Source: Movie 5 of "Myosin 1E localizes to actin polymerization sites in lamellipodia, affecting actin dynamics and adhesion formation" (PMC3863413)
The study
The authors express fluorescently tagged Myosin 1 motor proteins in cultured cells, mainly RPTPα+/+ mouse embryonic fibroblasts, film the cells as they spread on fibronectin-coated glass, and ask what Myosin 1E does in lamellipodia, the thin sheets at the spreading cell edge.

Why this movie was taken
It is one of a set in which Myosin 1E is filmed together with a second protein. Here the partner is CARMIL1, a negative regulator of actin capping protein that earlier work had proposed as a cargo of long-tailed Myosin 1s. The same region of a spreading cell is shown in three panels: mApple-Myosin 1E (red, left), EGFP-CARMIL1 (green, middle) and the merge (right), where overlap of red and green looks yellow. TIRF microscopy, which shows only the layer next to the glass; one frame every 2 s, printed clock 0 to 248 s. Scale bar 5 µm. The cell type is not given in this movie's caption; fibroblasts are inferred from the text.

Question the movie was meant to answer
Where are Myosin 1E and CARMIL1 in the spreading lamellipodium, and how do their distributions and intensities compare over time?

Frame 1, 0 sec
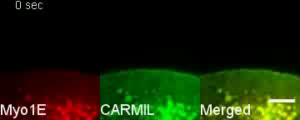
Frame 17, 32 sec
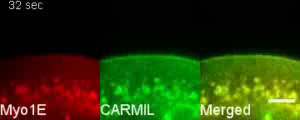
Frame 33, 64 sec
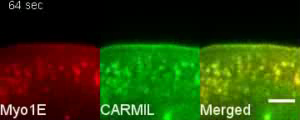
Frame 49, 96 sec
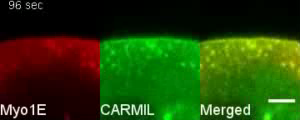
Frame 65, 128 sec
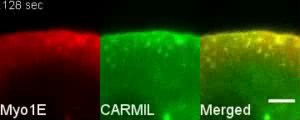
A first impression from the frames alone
A front of stationary Myosin 1E/CARMIL1 puncta travels outward faster than the cell edge, and protrusion slows around its arrival. Frames: puncta carrying both proteins stay fixed to the glass. New ones light up ahead while older ones fade behind, so the zone catches the margin by about 86 s. Protrusion falls from about 4–5 to 2–3 µm/min over the same period, and puncta behind the front are mostly lost. Established: actin waves can advance over substrate-fixed integrin sites, and spreading cells change phase as membrane reserve is used up. Inference: this may be an excitable assembly wave or a spreading-phase switch (contact formation, or local exocytosis adding membrane) that Myosin 1E and CARMIL1 both report. A moving band of inhibition left behind the wave would also explain the rear loss. One cell cannot show that the wave causes the slowing.

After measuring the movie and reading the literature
Fixed spots close in on a slowing edge
In one filmed spreading cell, fixed spots of Myosin 1E and CARMIL1 lit up typically 35–50 seconds after the cell edge had passed, and the zone of spots closed in on an edge that, in 6 of 7 strips, had already begun to slow.

A cell spreading on fibronectin pushes out a thin sheet, and behind its rim small spots of Myosin 1E and CARMIL1 appear on the glass. The first reader saw them as a front that outruns the rim, which slows around its arrival.

Two tests came out against simple stories. The rim slows first: its track breaks at 50–54 s in 7 of 7 strips, before spots form within 3 µm of it in 6 of 7. And a strictly constant delay between rim and spot fails here and in 2 of 3 other movies. Whether neighbouring spots trigger one another was not tested.

The front itself is real in this one cell. Spots stay in place to about one pixel, and later ones start further out in both colours (r = -0.90, n=54; -0.95, n=41). Apparent speed is 8.4–9.0 µm/min, against a rim that falls from about 6.3 to 2–3. The gap at birth shrinks from about 6 to 2.5 µm. Spots behind fade; rear red falls while margin red rises, so bleaching alone is excluded, though compression blurs the timing.

Where the rim's passage was filmed, spots lit a median 41 s (n=22) or 47 s (n=16) later. A front made this way copies the rim's earlier, faster track and must close in as the rim slows. That leaves only a 1.2–1.5-fold excess to explain, partly resting on extrapolation before time zero. In the FHOD1 movie, with a steady rim for most of its length, delay is constant and the speeds match. In the β3-integrin and paxillin movies the delay shortens, as here; the β3 delays are otherwise shorter and noisier. My selection of spots may exaggerate the shortening; without the time cutoff it is 7–12 s.

So a delay that shortens as spreading slows is the best reading, at about 60%. A cell-wide change of spreading phase, or signalling between sites, could shorten it; these movies cannot separate them.

The paper already describes stationary, transient spots of these proteins, with streaks under a decelerating rim in Fig. 2E and a still in S4C. It gives no birth order, lag or front speed in what I read. The nearest opened paper shows an inner zone advancing outward over new adhesions in spreading cells; moving actin–integrin waves over fixed integrins and phase-dependent slowing are known too.

I judge this a new case of a known kind. The residue, a shortening lag, needs uncompressed data from many cells filmed from first contact.

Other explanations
1) Excitable assembly wave with neighbour coupling (about 20%). For: straight front fits better than constant lag; excess over earlier edge speed; trailing loss; waves over stationary integrins exist in PMC3206032. Against: no excess in FHOD1; 8–9 µm/min is about five times the mean 1.6 µm/min of those waves; births scatter by 8–11 s about the front. Neighbour coupling untested.
2) Cell-wide timed switch that both shortens the lag and slows the edge (about 40% as a contributor, overlapping the main model). For: 7 of 7 bands slow at 50–54 s whatever the local arrival. Against as sole cause: births are ordered inside to outside over about 80 s.
3) Arrival of puncta slows the edge (about 5%). Against: slowing leads in 6 of 7 bands and the edge partly re-accelerates near 140–160 s with both proteins bright at the margin. For: 1 of 7 bands has arrival first, and speed does fall a little further (about 2.8 to 2.0) during 80–110 s.
4) TIRF contact or illumination change only (about 7%). For: both channels brighten together early. Against: rear green stays about 100 while rear red drops to about 21; authors saw such dots absent from a membrane marker in confocal and with greater contrast in TIRF than epifluorescence. No membrane dye in this movie.
5) Outward-moving particles (under 3%): drift at most about 1 px.
6) Compression (under 5% for the front; likely for the apparent simultaneous fades at 60 and 90 s).

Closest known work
Nearest: PMC2535565 (opened at passages): in spreading cells nascent adhesions form in the lamellipodium, actin flow slows locally, and the lamellum boundary advances outward towards them, often transiently narrowing the lamellipodium. Same: an inner zone moving outward over new fixed sites. Different: paxillin and actin flow as markers; flow, not protrusion, slows. Left as new: the order and lag of Myosin 1E/CARMIL1 puncta and the shortening of that lag.
PMC3863413 (source, opened): same stationary transient puncta; no front or lag analysis.
PMC3206032 (opened at passages): ventral F-actin waves followed by integrin waves, integrin speckles fixed; mean 1.61 µm/min, lifetime over 1 min, independent of the edge.
PMC2581916 (opened at passages): fast continuous P1 then slower P2 spreading with adhesions; accounts for slowing as a stereotyped phase change; no puncta front.
PMC4728310 (opened at passages): peripheral ring of active-Src puncta at 5–10 min on fibronectin, gone by 20 min; fixed time points.
PMC6310885 (abstract opening only): initial fibroblast spreading rate falls 2–8 fold in the first 10 min.
Yu 2011, cited by the source for actin at integrin clusters, was not retrieved.

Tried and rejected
Selection bias not fully removed: the lag fits kept puncta peaking before 110 s (main) or born before a cutoff (others), which drops long lags at outer sites; dropping puncta already lit at frame 1 removes short lags inside. Both favour apparent shortening. The table without the time cutoff still shortens, but only by 7–12 s. Excluding puncta within 7 px of the margin at their peak acts the other way. A refit without cutoffs was not run.
Mean-intensity row kymograph was dominated by the margin band. First edge trace was clipped at row 15; redone. First β3 lag of 100 s counted re-lighting at old sites; first events only. Movie 1 radial profile mixes internal spots with edge puncta: depth shallows only 18 to 13 px and the band fades, so no clear catch-up there. Fixed distance behind the edge is rejected in the main movie (halves), but in FHOD1 distance at birth did not shrink (2.9 to 3.8 µm, 6.4 at one interval). Local arrival versus local slowing rests on seven noisy bands and cannot exclude a weak link.

